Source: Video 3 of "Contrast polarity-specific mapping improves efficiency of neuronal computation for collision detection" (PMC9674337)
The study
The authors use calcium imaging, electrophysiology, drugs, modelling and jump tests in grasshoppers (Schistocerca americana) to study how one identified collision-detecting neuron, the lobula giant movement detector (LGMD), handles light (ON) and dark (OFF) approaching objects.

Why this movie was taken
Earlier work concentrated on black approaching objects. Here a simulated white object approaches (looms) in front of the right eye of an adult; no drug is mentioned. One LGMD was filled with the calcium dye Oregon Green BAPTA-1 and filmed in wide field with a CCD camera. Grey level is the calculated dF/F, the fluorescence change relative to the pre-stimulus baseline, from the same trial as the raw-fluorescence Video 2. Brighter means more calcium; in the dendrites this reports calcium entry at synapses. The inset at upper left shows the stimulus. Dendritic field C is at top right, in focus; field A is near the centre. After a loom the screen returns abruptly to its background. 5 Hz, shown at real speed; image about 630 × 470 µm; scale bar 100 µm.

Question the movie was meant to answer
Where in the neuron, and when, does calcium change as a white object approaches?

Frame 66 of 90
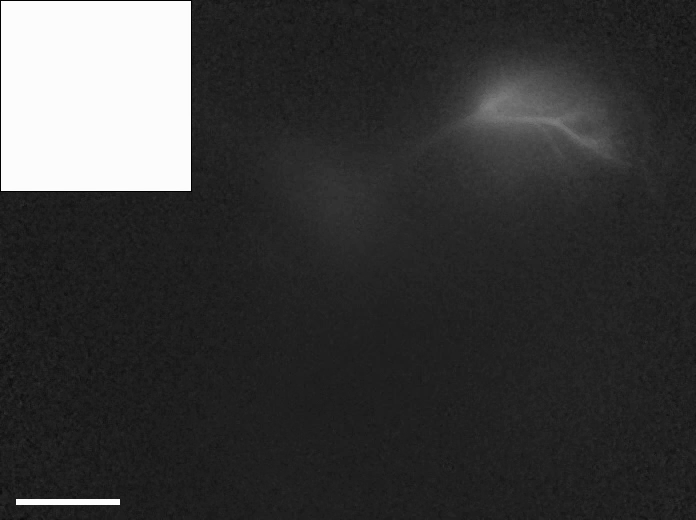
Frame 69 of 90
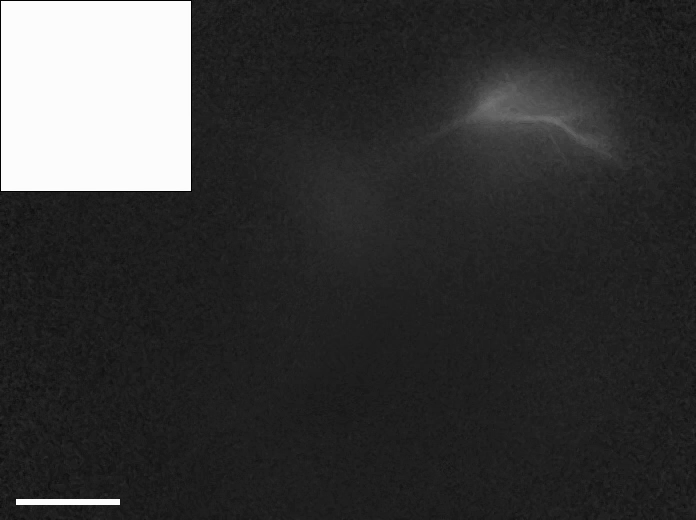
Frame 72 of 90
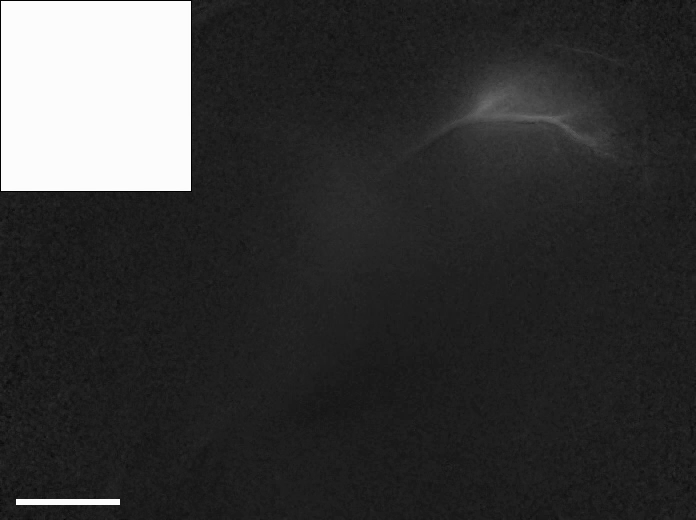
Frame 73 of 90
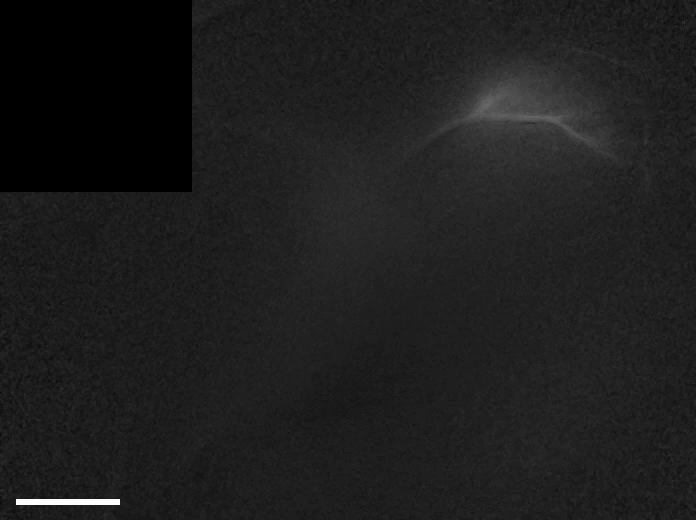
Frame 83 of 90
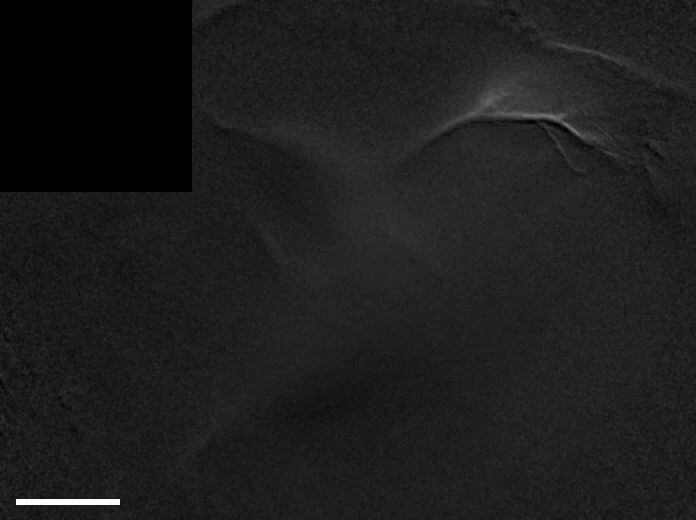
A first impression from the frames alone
Return to darkness raises calcium slightly in field A while field C keeps falling. Seen: when the screen goes from bright to dark at frame 73, field A's fan lightens smoothly, peaks about two frames later and fades, while field C declines without a second rise. The lightening lacks paired light and dark edges and begins before the main tissue shift. Inference: OFF excitation reaches field A and not measurably field C, so one neuron may sort ON and OFF input onto different dendrites. The rise is small, about a twentieth of field C's loom peak, perhaps because presynaptic inhibition limits responses to large OFF steps, and poor focus contributes.

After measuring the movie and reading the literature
Darkening screen briefly re-excites the LGMD's field A
When the white screen goes dark after the approach, calcium rises again in the collision neuron's large out-of-focus dendritic fan while the smaller fan keeps declining; this is real in the one trial filmed, and the source paper already plots it for that trial and tests it across 17 animals.

The LGMD warns a grasshopper of approaching objects. The claim checked was that, when the white screen returns to black after the approach, calcium rises slightly in the neuron's large, out-of-focus field A while the smaller field C goes on recovering. The movies hold only one such darkening, in one cell, so no repeat could be counted.

In that one event the observation holds. Lower-right field A rises from 4.4 to about 10 grey levels between frames 71 and 75, against baseline noise of 0.5; the inset turns black at frame 73. The rise survives registration of the raw movie and background subtraction. Field C falls throughout. The rise is about 4% of field C's peak, as the reader said, but about 40% of that region's own response to the white object. Stray light has the wrong sign. Two qualifications: the paler central patch is the spike initiation zone, which pauses rather than rises in dF/F, and in raw fluorescence that zone rises too, so some contribution from spiking or scatter cannot be excluded.

The opposite switch was filmed once, after a black approach in the same cell. There field C jumps from 42 to 62 grey. Field A shows no clear rise; its raw decline is shared by the background, and after subtraction it is flat or slightly up. The OFF-step map resembles the late black-approach map (correlation 0.76, though 0.54 with its early part and with centres about 64 pixels apart), and the ON-step map resembles the white-approach map within field C (0.87).

So darkening favours field A and brightening favours field C. This is a bias. A black dot lights field C as well in Video 5, and the paper's averages show a small field C response to darkening. Whether this trial contains one is undecided. That the calcium enters at synapses is inferred from the paper, not seen.

The paper reports exactly this. Figure 2E, matched to this trial, stars the field A rebound. The text and Figures 2G, 2J and 2L state that OFF flashes are larger in field A and ON flashes in field C, in 17 animals.

The reader's remaining idea, that presynaptic inhibition keeps the response small, is untested: it needs steps of graded area. Lateral inhibition among these inputs has been proposed. Verdict: a real effect, correctly seen, already plotted and quantified in the source paper.

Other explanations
Tissue movement or focus shift, about 2%: rise is in a smooth area, starts at the switch before the edge artefacts of frames 80-83, and survives rigid registration. Axial focus change cannot be corrected here.
Stray screen light, about 1%: screen darkened while fluorescence rose locally; lower-left raw background changed by about 0.1.
Spike-driven calcium or scattered light from the spike initiation zone, about 4%: for, raw fluorescence there and in the bright centre rises too and the paper's spike-zone trace rebounds; against, the dF/F rise is largest on the distal lower-right fan and follows the black-loom map.
Small size due to presynaptic inhibition: untested. One brief step against seconds of summed expansion, adaptation, inhibition of the neuron itself and poor focus are equally open. Lateral inhibition among these inputs is described in PMC5075876.

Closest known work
Nearest: PMC9674337, the source (opened): same effect, same trial, plus a 17-animal test. Nothing is left as new in the observation; only the presynaptic-inhibition guess about size was not found in the passages read.
PMC5075876 (opened at passages): proposes lateral and self inhibition among LGMD inputs; no OFF-flash imaging by field in those passages.
PMC5947989 (opened at passages): dendritic channels and localized ON flashes recorded electrically; no field A versus C ON/OFF calcium comparison in those passages.
PMC11592146 (search abstract only): later model that takes polarity-specific dendrites as known.

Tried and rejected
Registration of raw movie: rise persists. Background subtraction: rise persists in the white-loom movies, but it removed my earlier statement that field A falls at the ON step in Video 4. Exponential extrapolation: backgrounds deviate too, so the weak field C excess is not counted. Comparing grey sizes between Videos 3 and 4: rejected, display scales may differ. Duplicate frames: none. Videos 5 and 7 as independent repeats: no full-screen switch.

